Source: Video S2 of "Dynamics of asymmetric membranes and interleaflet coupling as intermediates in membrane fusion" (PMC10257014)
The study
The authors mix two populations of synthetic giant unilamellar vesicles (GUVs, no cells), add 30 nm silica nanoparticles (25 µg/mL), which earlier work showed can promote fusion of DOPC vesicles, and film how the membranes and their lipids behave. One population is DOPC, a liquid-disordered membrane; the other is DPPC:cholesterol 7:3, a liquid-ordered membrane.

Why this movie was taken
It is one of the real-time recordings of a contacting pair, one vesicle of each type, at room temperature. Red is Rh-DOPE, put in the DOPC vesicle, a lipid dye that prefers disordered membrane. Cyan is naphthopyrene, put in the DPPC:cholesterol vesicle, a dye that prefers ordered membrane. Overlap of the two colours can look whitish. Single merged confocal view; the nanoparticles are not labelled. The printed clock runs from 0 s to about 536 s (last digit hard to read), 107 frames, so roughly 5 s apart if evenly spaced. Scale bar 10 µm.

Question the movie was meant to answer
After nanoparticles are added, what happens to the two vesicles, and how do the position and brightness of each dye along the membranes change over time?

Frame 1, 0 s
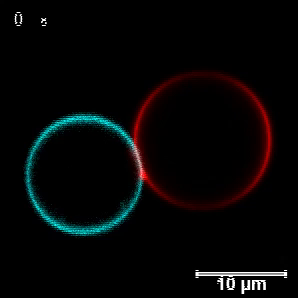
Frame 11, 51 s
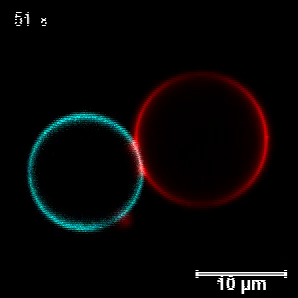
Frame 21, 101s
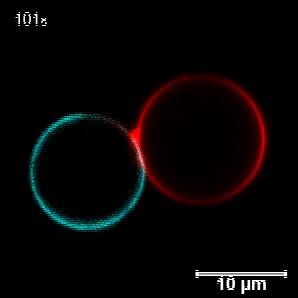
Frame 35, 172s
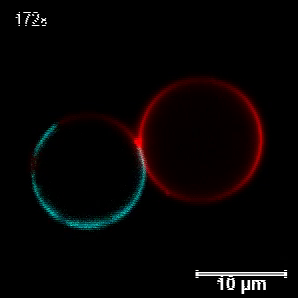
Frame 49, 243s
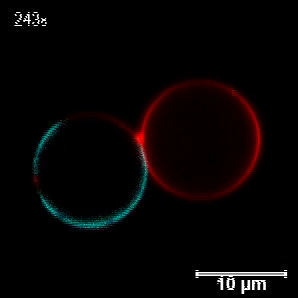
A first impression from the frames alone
One steady membrane-consuming process could explain the early shrinkage, the missing area after fusion and the final rounding. Seen: the DOPC vesicle narrows from about 14.8 to 12.3 µm by 323 s and stays round. After fusion the volume stays near that of two 12.3 µm spheres until about 511 s (15.7 µm), then the sphere may shrink again, to 15.4 µm. Calculated from these diameters: the DOPC vesicle loses about 210 µm² in 323 s, or 0.65 µm²/s. Total area is about 950 µm² at 323 s and 770 µm² at 511 s, so about 180 µm² disappears in 188 s, a similar or slightly higher rate. Inference: disordered membrane is removed continuously, perhaps by silica uptake or inward budding. Before fusion a tense vesicle must lose lumen along with area. Fusion supplies slack, so volume holds while the excess is consumed. Once the body is a tense sphere, volume falls again. Area loss would then be the motor for the final rounding. Established: an impermeable solute would concentrate as over 40% of the volume is lost, and membrane tension could not hold the resulting osmotic pressure, so solute leakage through transient pores is likely unless the medium also changes.

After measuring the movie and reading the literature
Real vesicle shrinkage; single cause not shown
In one movie a fluid vesicle loses a third of its membrane and over 40% of its contents before fusing while its stiffer partner barely changes, but membrane also goes missing after fusion in two other movies without clear earlier shrinkage, so one steady process is not shown to link the two.

What cannot be tested comes first: there is no labelled silica, lumen dye, particle-free movie or z-stack of this vesicle, so any cause is inferred.

The observation is right in this one movie. The DOPC vesicle narrows from 14.85 to 12.26 µm in 323 s, staying round, and loses 221 µm² of membrane and 44% of its volume; the ordered vesicle touching it barely changes. Focus drift was the obvious artefact, since the lumen grows hazy and the ring broadens slightly. But the in-plane distance between centres falls with the shrinking radius, 13.67 to 12.50 µm, where drift predicts 13.72 and tilt 13.06, and the fused body holds 1916 µm³, the sum of the shrunken vesicles (1939), not of the originals (about 2,690). One result is unexplained: red signal drops 25% in the fusion step.

The loss slows from 0.87 to 0.58 µm²/s; an exponential of 0.0012 per s beats a line. Strobl et al. found exponential shrinkage of DOPC vesicles taking up silica, with pores proposed to release lumen. That is the likeliest cause. Against it, 0 of 3 other movies show shrinkage, and the two long enough to test have slightly positive slopes. The claim is therefore limited to one event.

One process running through fusion is not established. The septum shows about full red and full cyan, so it is probably two bilayers; counting both, area is 939 µm² against 947 one frame earlier. About 175-195 µm² is lost later, mostly while the septum retracts with a brightening tip. The outer caps change little, and ordered membrane falls as well as disordered. Other movies give the stronger argument: missing area appears in 2 of 2 others that fuse. S1 goes from 981 to about 800-820 µm² and S3 from 896 to 674-744 µm², within seconds, with no earlier shrinkage in S1; S3 was filmed too briefly beforehand to tell. The paper's Fig. 1 projection shows out-of-plane bulges, though in another vesicle.

Evidence for continuity remains. Average loss after fusion, 0.5 to 1.1 µm²/s depending on sheet number, is near the early rate, and the last frames shrink at 1.1 +- 0.3. I first took the slow 30 s after fusion (0.21 to 0.31 µm²/s across 18 analysis variants) as refuting it, but the slowest equal window before fusion is 0.29, so it does not decide. Rounding took about 20 s as the septum disappeared, which suggests release of the waist as the motor.

The paper does not report the shrinkage. Its composition table uses initial areas, which this event would violate.

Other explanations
One continuous consumption through fusion (about 20%). For: mean loss in frames 66-102 is -0.5 to -0.6 (single septum) or -1.0 to -1.1 µm²/s (double), close to the early rate; volume holds then falls as predicted; -1.09 +- 0.32 in frames 102-107 (five intervals). Against: missing area in 2 of 2 other fused events is too fast for it; cyan area falls too. The apparent pause after fusion (-0.21 to -0.31 over 18 analysis variants, frames 66-72) is NOT decisive: the slowest pre-fusion window of equal length is -0.29.
Focus drift (about 10%). For: haze and ring broadening. Against: centre distance, volume balance, and ring dimming (about 23% by frame 65) well short of defocused frame 94 (43%).
Lipid transfer to the hemifused Lo vesicle as main cause (about 10%). Against: shrinkage starts at frame 1, the red dome near frame 20; Lo area does not grow.
Hyperosmotic medium (5-10%). Against: Lo neighbour nearly constant; water loss alone would leave a flaccid vesicle. Low Lo water permeability keeps it open.
Laser damage or oxidation: not excluded.

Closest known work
PMC4311713 (Strobl et al. 2014, relevant passages opened). Same: DOPC giant vesicles, silica, salt; continuous shrinkage often over 50% of area, spherical shape, exponential A(t), proposed lumen release through fission pores. Differs: single vesicles, visible particles, no ordered partner, no fusion. Left as new: one event in a hemifusing Ld-Lo pair with the Lo partner spared, and a volume balance across fusion.
PMC10257014 (source, opened): same movie, different question.
Arribas Perez & Beales, Langmuir 2021: not in the open collection, not opened; may already show DOPC shrinkage.
PMC9041541: abstract only.

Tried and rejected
Focus drift and tilt as full explanation. Lumen haze as proof of internalised membrane: after fusion it differs between lobes (about 1.9 vs 0.3) and the display clips background; inconclusive. The pause after fusion as a decisive refutation: weakened by the scatter check, which covered frames 66-78 and 97 only before its time limit; final-frame slopes were not re-tested. A check returned nothing. The area routine reads a synthetic sphere 1.4% low. S1 volume rises 2045 to 2131-2201 after fusion and S3 runs 1830 to 1659-1909, so single-slice areas carry several percent error, less than the 17-25% missing. S4 fits failing in frames 73-85 were redone. Septum lengths for frames 96-107 in a check (red ring picked up) and S1 whole-body fits before fusion were discarded.

